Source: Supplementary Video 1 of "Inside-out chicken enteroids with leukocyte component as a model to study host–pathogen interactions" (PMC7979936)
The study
The authors isolate pieces of intestinal lining from chicken embryos (about embryonic day 18) by collagenase digestion and culture them to make a laboratory model of the chicken gut. They compare pieces embedded in Matrigel, a gel scaffold, with pieces floating freely in medium.

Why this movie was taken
It follows the floating culture live over its first day. The supplement calls the starting material embryonic crypts; the main text says that what is isolated from embryos is villi. It is a single panel of transmitted light (described as brightfield, 10x objective), with no fluorescent marker, cropped to a region chosen by the authors. No Matrigel is used; no drug or infection is mentioned. Images were taken every 5 min from 1 to 25 h of culture; the printed clock runs from 0000 to 23:59, read here as hours and minutes, so zero is probably about 1 h of culture. Scale bar 100 µm.

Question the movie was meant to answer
How, if at all, do the shape and outline of the floating tissue pieces change during the first day of culture, and when?

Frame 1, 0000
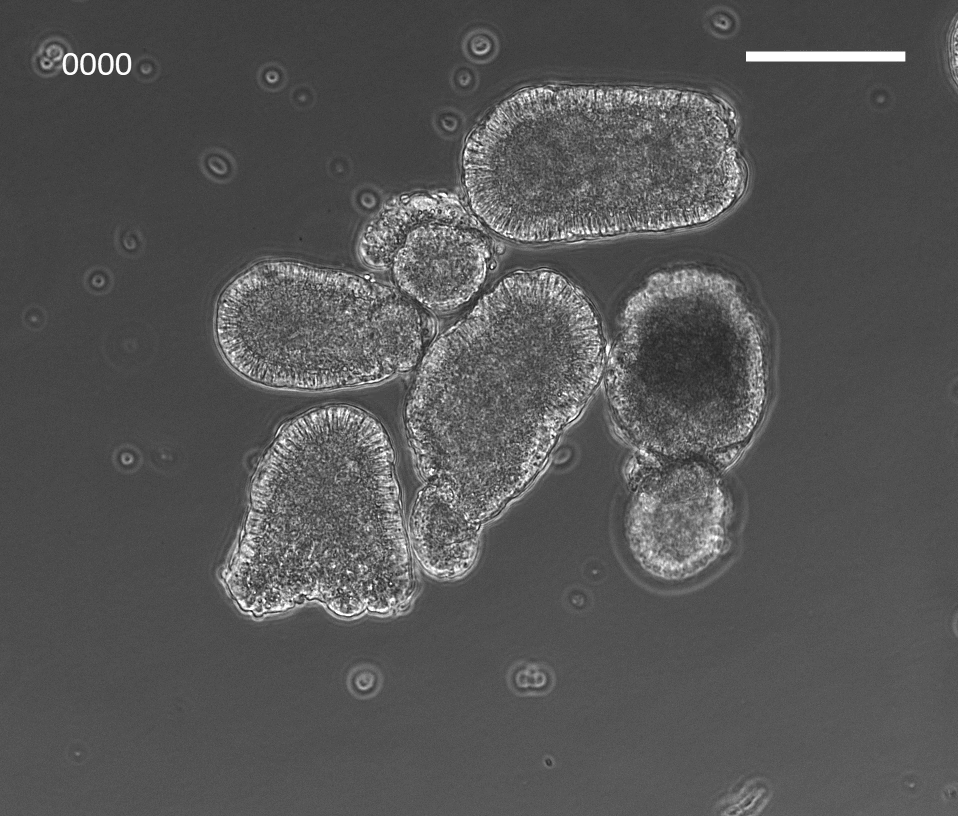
These are fragments of embryonic chicken gut lining, and each intact villus is a finger of connective tissue covered by one layer of columnar epithelial cells. In the gut, those cells absorb nutrients through apical surfaces facing the lumen, while junctions seal the sheet and their bases rest on a basement membrane over a core of mesenchyme, vessels and immune cells. Floating without Matrigel, the fragments have no surrounding scaffold, so the movie tests whether the epithelium can hold its shape, close its torn edges and round up, or instead falls apart.

About an hour into culture, the epithelium is still well organised. Tall cells stand side by side in a radially striped rim roughly 20 µm deep around the larger pieces, with a granular interior that probably includes the core. Their outward-facing ends are probably apical, as in the villus, though no marker confirms polarity. The pieces keep villus-like shapes: elongated fingers with domed tips, up to about 175 µm long. The bell-shaped piece has a clear palisade over its dome but a broad, ragged, lobed base without one, probably where it tore from the gut wall. Several pieces touch, but contact alone does not show adhesion. The dark centre of one rounded piece probably reflects thickness; cell death cannot be excluded.

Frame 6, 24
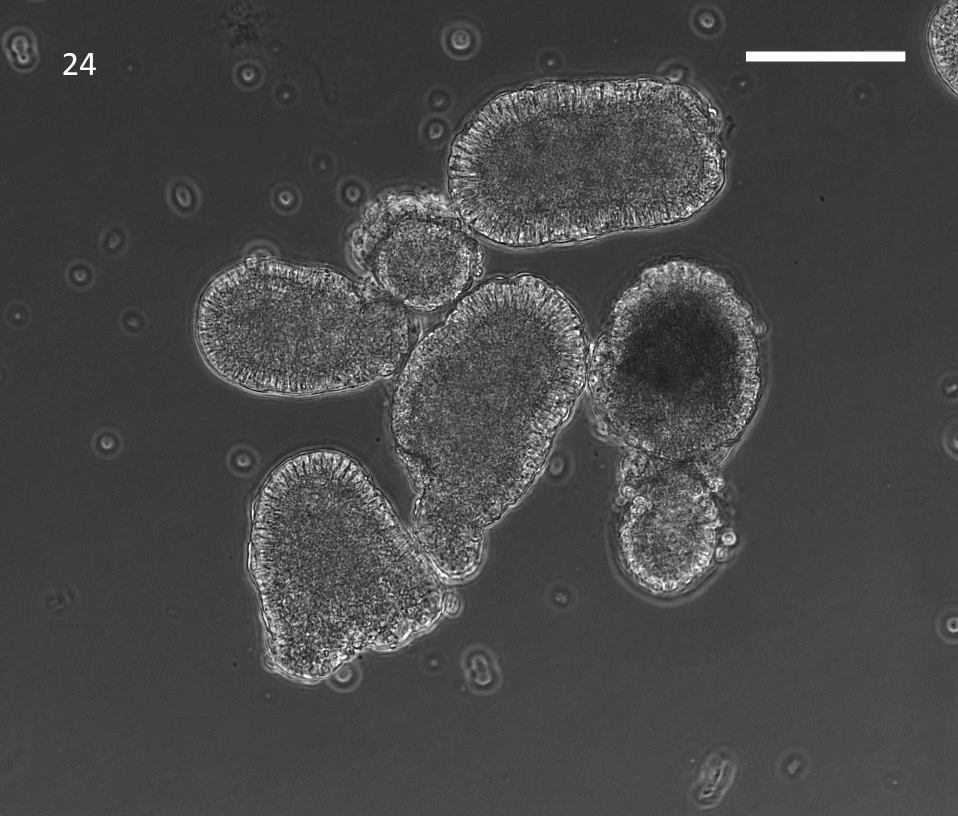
Over these first 24 minutes (reading the clock as minutes), the epithelium mostly holds its architecture. The larger fragments keep their finger-like outlines and tall-cell palisades, so neither general rounding up nor breakdown has begun. Cell junctions and the tissue core probably maintain these shapes without an outside gel.

The bell-shaped villus fragment moves most: it slides away from the cluster and turns until its flank meets its neighbour's narrow tail. It does so largely as one body, which fits passive drift or settling better than cell crawling. Its torn base looks slightly less notched, but stays lobed and without a palisade. Early contraction of the wound edge is possible; tilting could look the same.

The boundary between that neighbour and its small lobe becomes less distinct, perhaps as they press together, though fusion is unproven. Rounded cells stand out more on the small body beneath the dark-centred piece, perhaps loosening or shedding, but that body has also come into better focus.

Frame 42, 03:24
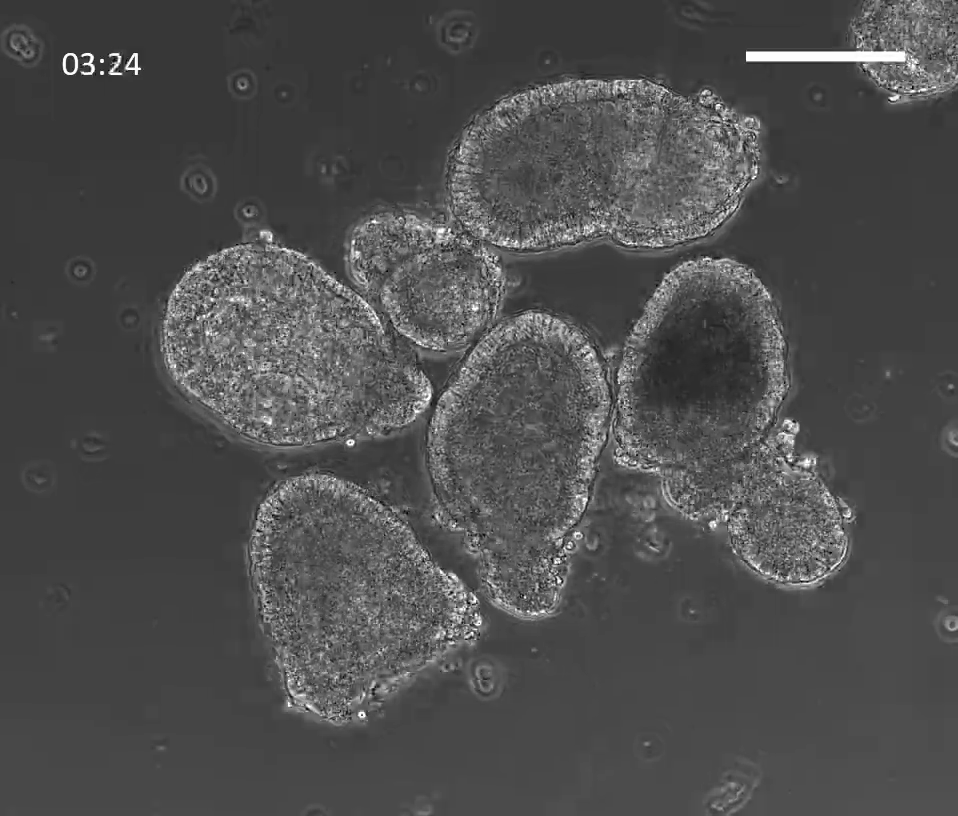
The fragment at the outer edge of the cluster swells throughout this interval, at first slowly and then quickly. Its width grows from about 80 to 90 µm by 02:24 with the tall-cell palisade still clear, then reaches about 110 µm by 02:54 and nearly 120 µm by 03:24 as the palisade fades. Its narrow torn end persists as a small cone. Probably fluid accumulates beneath the epithelium, stretching and thinning the sheet; a flattened villus rolling face-on could look similar, but a long steady gain fits filling better. The longest fragment starts earlier at its torn end, which becomes a pale bulge with a shallow waist beside it by about 01:34, so remodelling is local and starts at different times in different pieces.

Torn ends are not visibly sealed. Rounded cells gather there and on the bell-shaped fragment's base, probably shed or loosened cells. The bell-shaped fragment and its neighbour separate, so their contact had not become lasting adhesion. By contrast, the dark-centred piece keeps its small companion as it swings aside on a neck of tissue, suggesting a real physical link.

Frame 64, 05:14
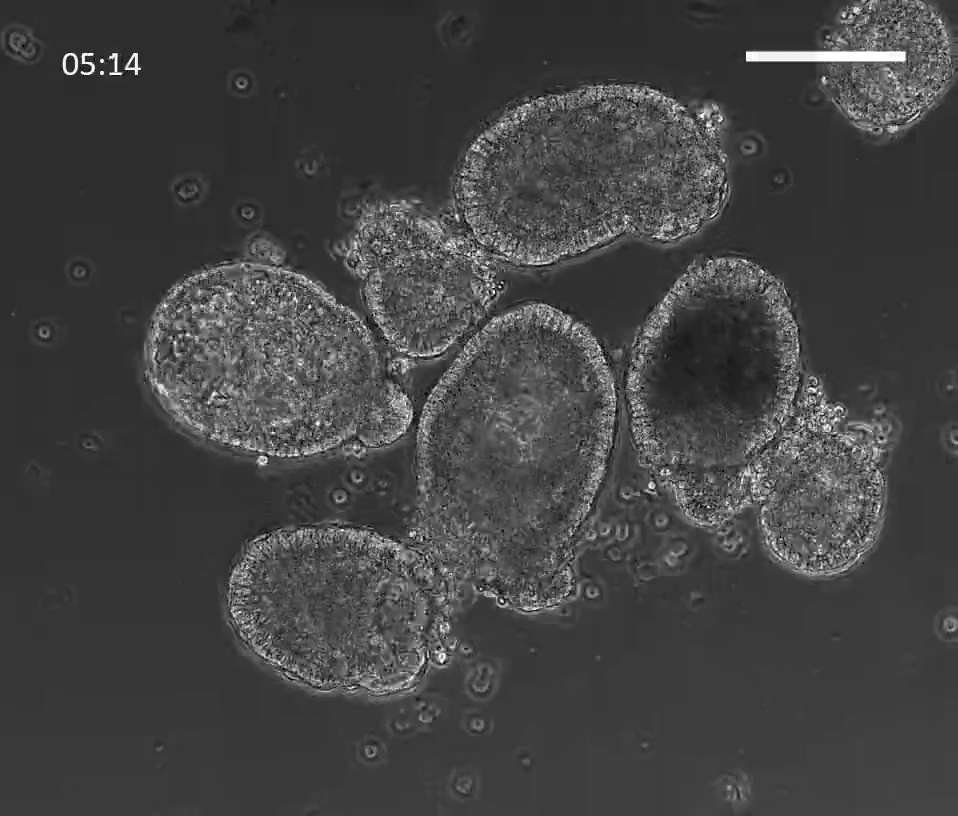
The fragments are now compacting and rounding, each on its own schedule. The bell-shaped villus fragment loses the corners of its torn base from about 03:44, becomes oval by 04:19 and is smaller by 05:14. Its palisade now occupies more of the outline, though the former base stays ragged. Probably the wound edge contracts, drawing epithelium around the core; turning toward the viewer could exaggerate the shrinkage. The longest fragment shortens from about 195 to 170 µm between 03:44 and 03:59 as the pale bulge at its torn end subsides, which also fits loss of fluid. The central fragment later widens as its tail is largely drawn into the body.

The swollen fragment first goes on filling, to about 195 by 125 µm at 04:19. It then shrinks to about 163 by 113 µm within five minutes, by 04:24, and its torn cone becomes a rounded lobe behind a notch. Sudden loss in both dimensions fits leakage from a fluid-filled space, supporting the earlier fluid interpretation over simple rolling.

More rounded cells collect around torn ends and necks, so shedding probably accompanies remodelling. The bell-shaped and central fragments touch again, but fusion is not shown.

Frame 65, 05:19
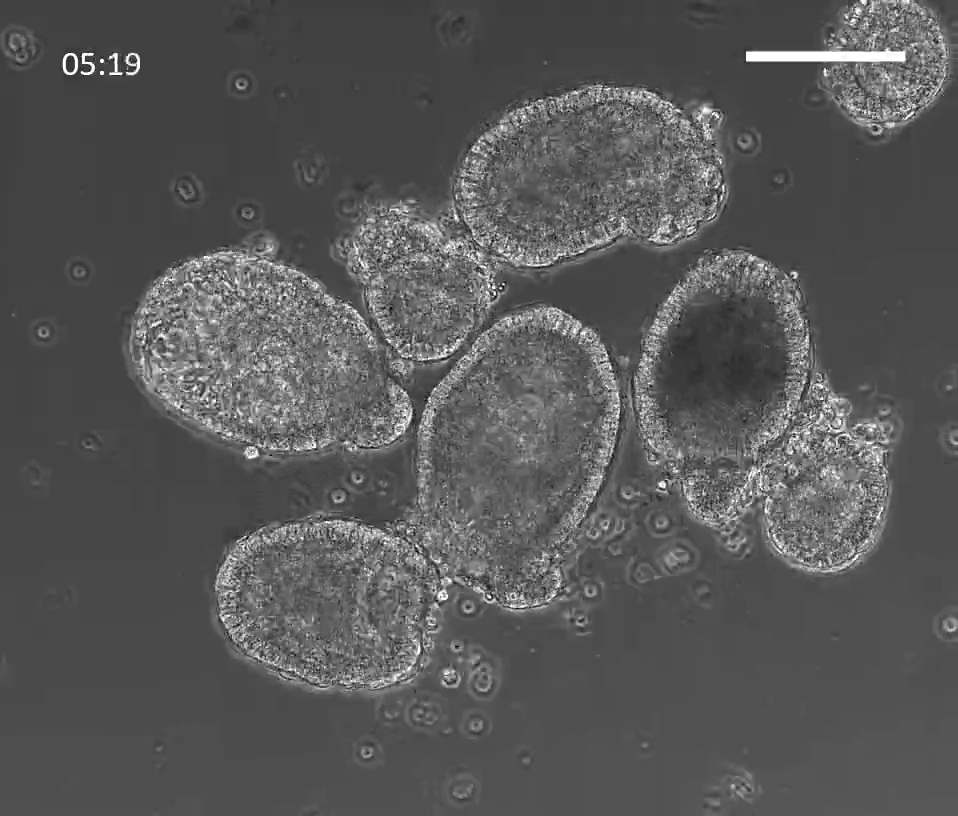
The swollen fragment changes most in these five minutes, probably continuing to redistribute tissue and fluid rather than simply deflating. It lengthens from about 165 to 175 µm as its domed end moves outward, and its small torn-end lobe joins the body through a broader shoulder, though a notch remains on one flank. Short, partly radial streaks now show at the domed end. The epithelial cells there may be regaining height as tension falls, but a slight turn or focus shift could also reveal them.

The bell-shaped fragment's former base becomes smoother, and its tall-cell rim can be followed farther around the shoulder facing the central fragment. This fits continued drawing-in of the torn edge, but the piece also shifts, so rotation may contribute and closure is not shown.

The dark-centred piece and its small companion shift together by a few micrometres, further supporting a physical link. The longest fragment keeps its waist and barely changes.

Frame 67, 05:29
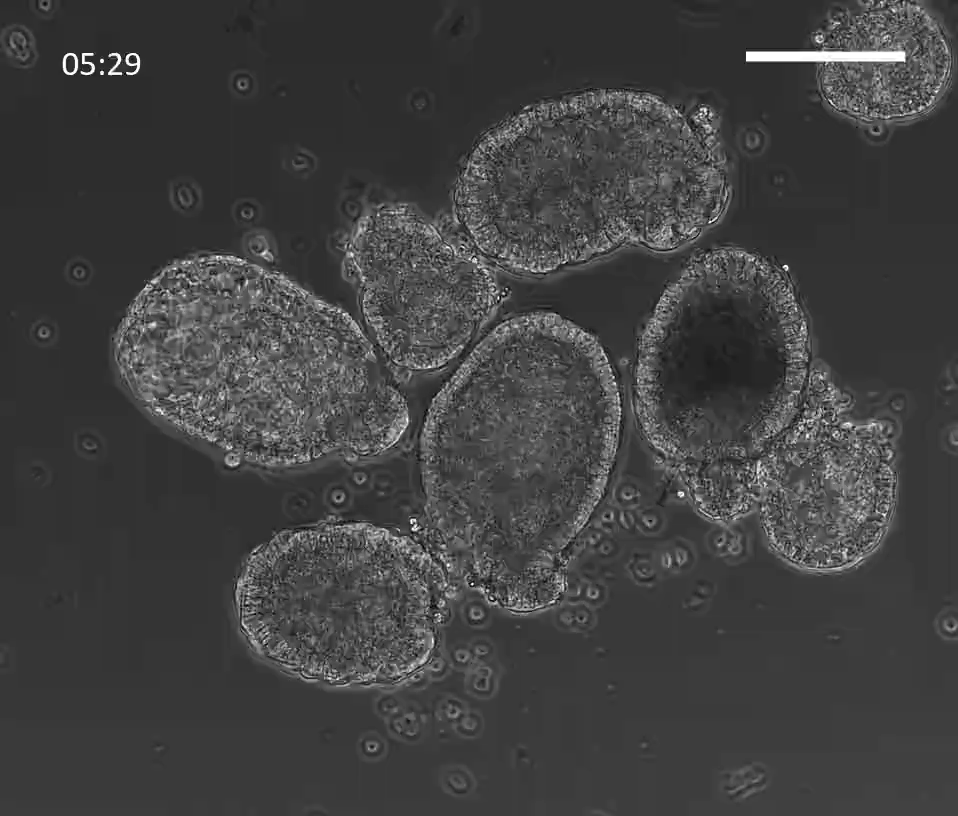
The swollen fragment keeps redistributing its contents along its length. Its domed end pushes outward again, lengthening it from about 180 to 190 µm, while the notch beside its torn-end lobe shallows into one tapering outline. Probably fluid and core tissue shift toward the dome as the torn end contracts. The radial streaks there give way to patchy texture, so the idea that its cells were regaining height is not supported.

The bell-shaped fragment keeps compacting, shortening from about 140 to 130 µm. Its former base becomes rounder and an internal arc near it disappears, which fits core and wound edge being drawn in, though rotation could contribute and rounded cells still cover that side.

The central fragment's torn end narrows to a distinct knob behind a neck, so its tail was not fully absorbed; contraction around the opening may be pinching it. The dark-centred piece's tall-cell rim can now be traced between body and companion, but a focus shift may reveal it. The longest fragment keeps its waist.

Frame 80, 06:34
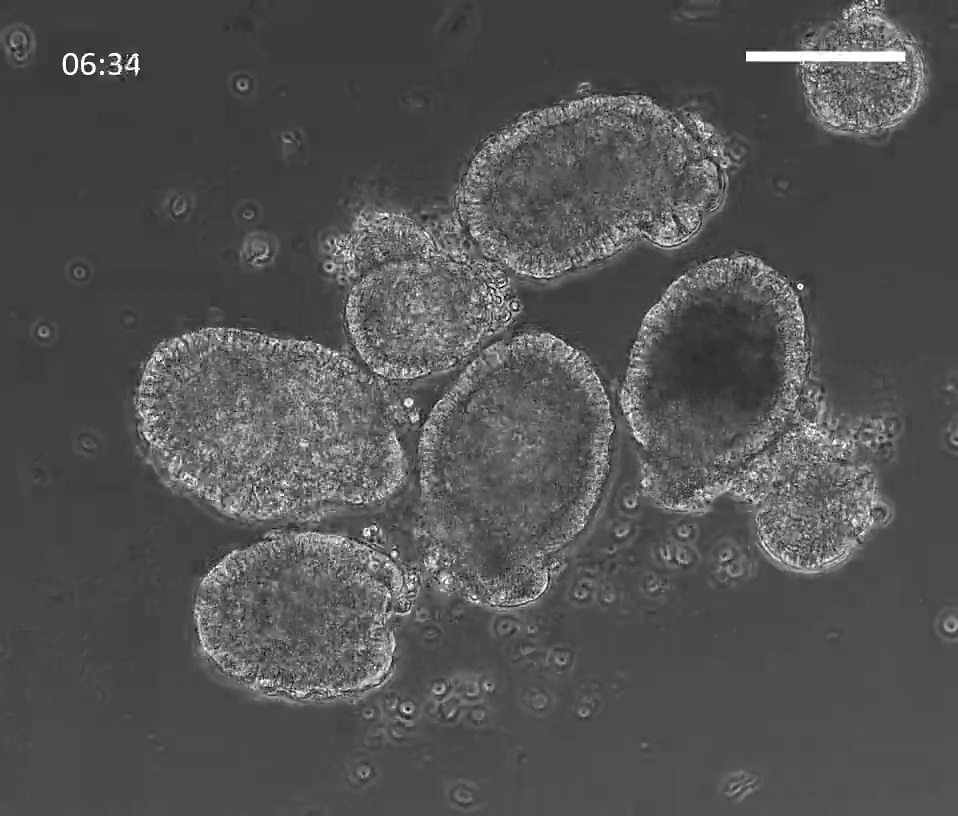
The swollen fragment abruptly loses volume, probably by leaking, then partly refills. Between 05:39 and 05:49 it collapses from about 185–190 to 145 µm long and narrows sharply, losing about a third of its projected area, while its torn-end lobe pinches out. Its outline then climbs back to about 160 µm by 05:59 and 170 µm by 06:34, and the lobe merges into a broad, blunt end. Rapid collapse followed by slower refilling is hard to explain by rolling. Probably the epithelium pumps ions inward, water follows, and a weak torn edge gives way; a squeeze by contractile cells in the core could trigger the release, and no outflow is seen directly. The tall-cell palisade returns as the volume drops and persists during refilling, so released tension probably lets these cells regain height.

Elsewhere, compaction continues. The bell-shaped fragment's former base folds into a cleft from about 05:59, probably as its edge tucks inward. The central fragment's knob broadens and its neck fades. The small piece between the longest and central fragments rounds into a rimmed body, leaving a granular cap and loose cells outside, perhaps separating intact epithelium from damaged tissue.

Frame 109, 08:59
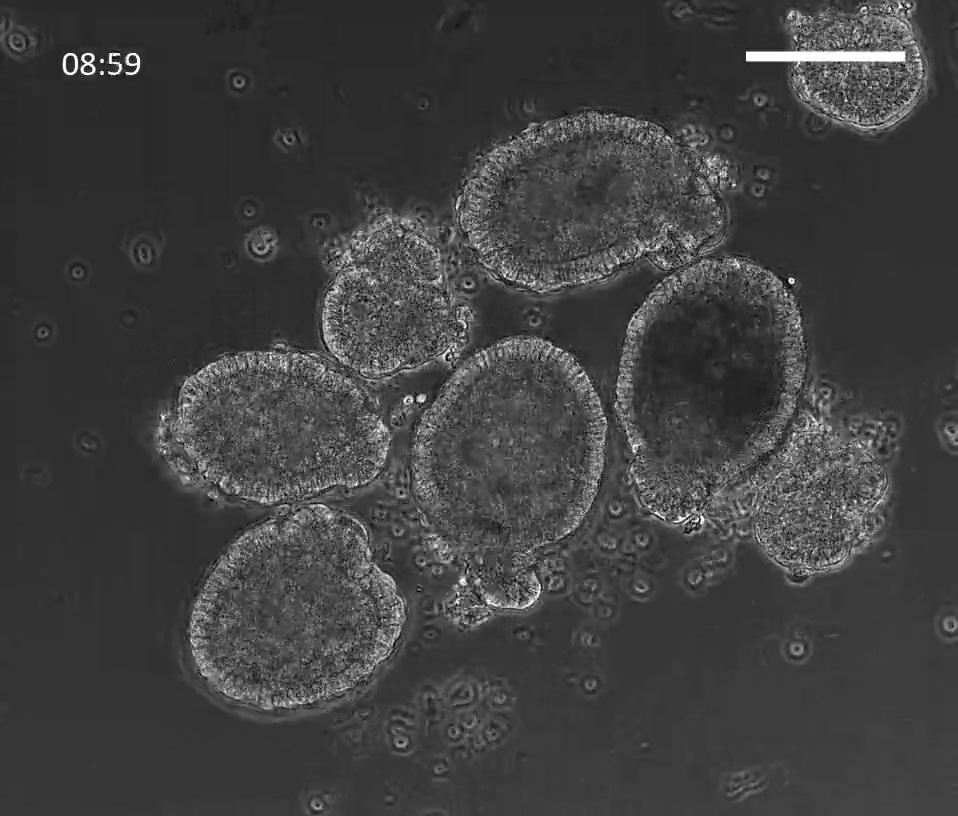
The fragments now swap between filling and emptying. The swollen fragment refills to about 181 by 124 µm by 06:54, then drops to about 158 by 105 µm within five minutes, by 06:59. This comes a little over an hour after its 05:49 low, so filling to a threshold and then leaking is a plausible cycle. It shrinks on to about 148 µm long by 07:24, barely recovers by 08:09, then settles into a compact oval about 135 µm long. Its palisade becomes nearly continuous, again fitting cells that regain height as pressure falls. From 08:34 loose cells collect at its domed end, so shedding is not confined to torn ends.

The bell-shaped fragment reverses its compaction, widening across its short axis from about 105 to 130 µm while its cleft shrinks to a notch flanked by tall cells. Its edges have probably met well enough to hold fluid, though turning could contribute and sealing is unproven.

The central fragment swells from about 124 to 132 µm across by 08:19, then falls to about 120 µm by 08:49. Meanwhile its neck re-forms and a clump and trail of cells emerges from its torn end, leaving a small knob outside a rounder body, probably as core or damaged tissue is pushed out. The dark-centred piece's companion becomes more ragged, so not every piece is repairing.

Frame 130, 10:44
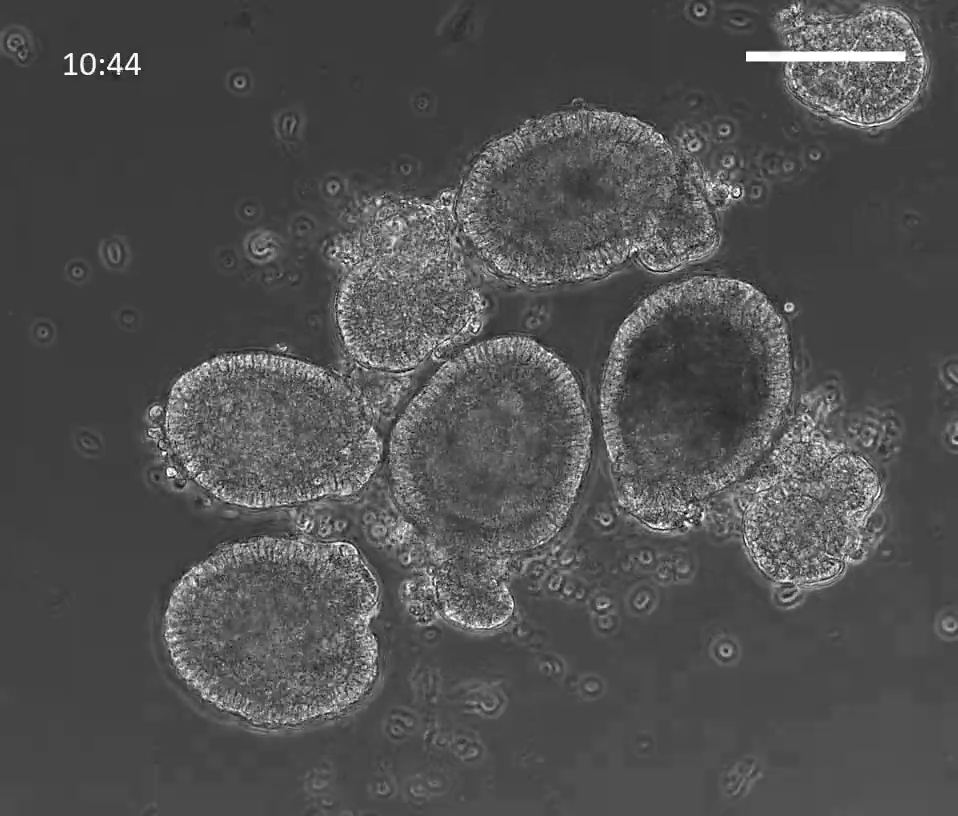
The fragments now sort intact epithelium from torn tissue, with no burst or large refill of the main bodies. The central fragment shows this best: its body rounds up slightly, to about 125 µm across, while its knob grows and gains a smooth, domed outline. Continued squeezing of core through the neck could enlarge it, perhaps with epithelium covering its tip, though focus may contribute. The longest fragment follows: its waist isolates a rounded lobe, and its tall-cell rim now curves between body and lobe. The dark-centred piece shortens from about 165 to 158 µm as its torn end rounds in.

The small piece's granular cap swells out abruptly between 10:09 and 10:29, spreading against the longest fragment, while its rimmed body stays intact. The boundary between them blurs in places, so the cap may be loosening as damaged tissue or filling as a connected lobe; the movie does not yet separate these.

The swollen fragment holds at about 135 µm, so filling and leakage probably balance or have paused. The bell-shaped fragment drifts away and turns, but its notch persists, so closure remains unproven. The companion is folding into lobes rather than simply disintegrating.

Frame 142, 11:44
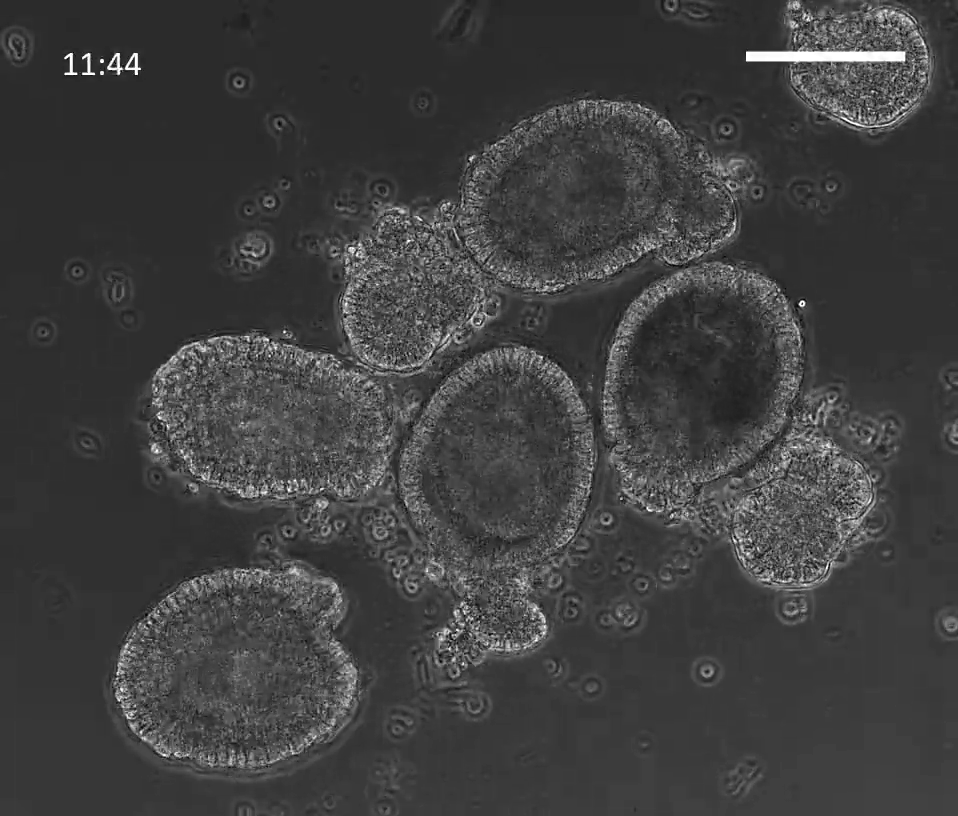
The epithelial bodies mostly fill again, while torn tissue is partly reclaimed. The swollen fragment holds at about 135 µm until 11:24, then jumps to about 155 µm by 11:34 and stays there. This could be another round of fluid filling after a pause, but its palisade stays prominent, unlike in earlier swelling, so a turn exposing a longer face is also plausible.

The bell-shaped fragment enlarges more steadily, from about 134 to 150 µm long, although its notch widens from 11:04 as one lip curls outward into a lobe. Growth despite this notch suggests a fold in an already closed sheet, or a rotating rim; the two are not separable here.

The small piece's loosened cap rounds up, then merges into one pear-shaped outline by 11:44, so the earlier idea that it was being discarded is weakened. The longest fragment's lobe extends as its waist shallows. The central fragment keeps its neck while loose cells cluster beside its knob, and the companion consolidates into smoother lobes.

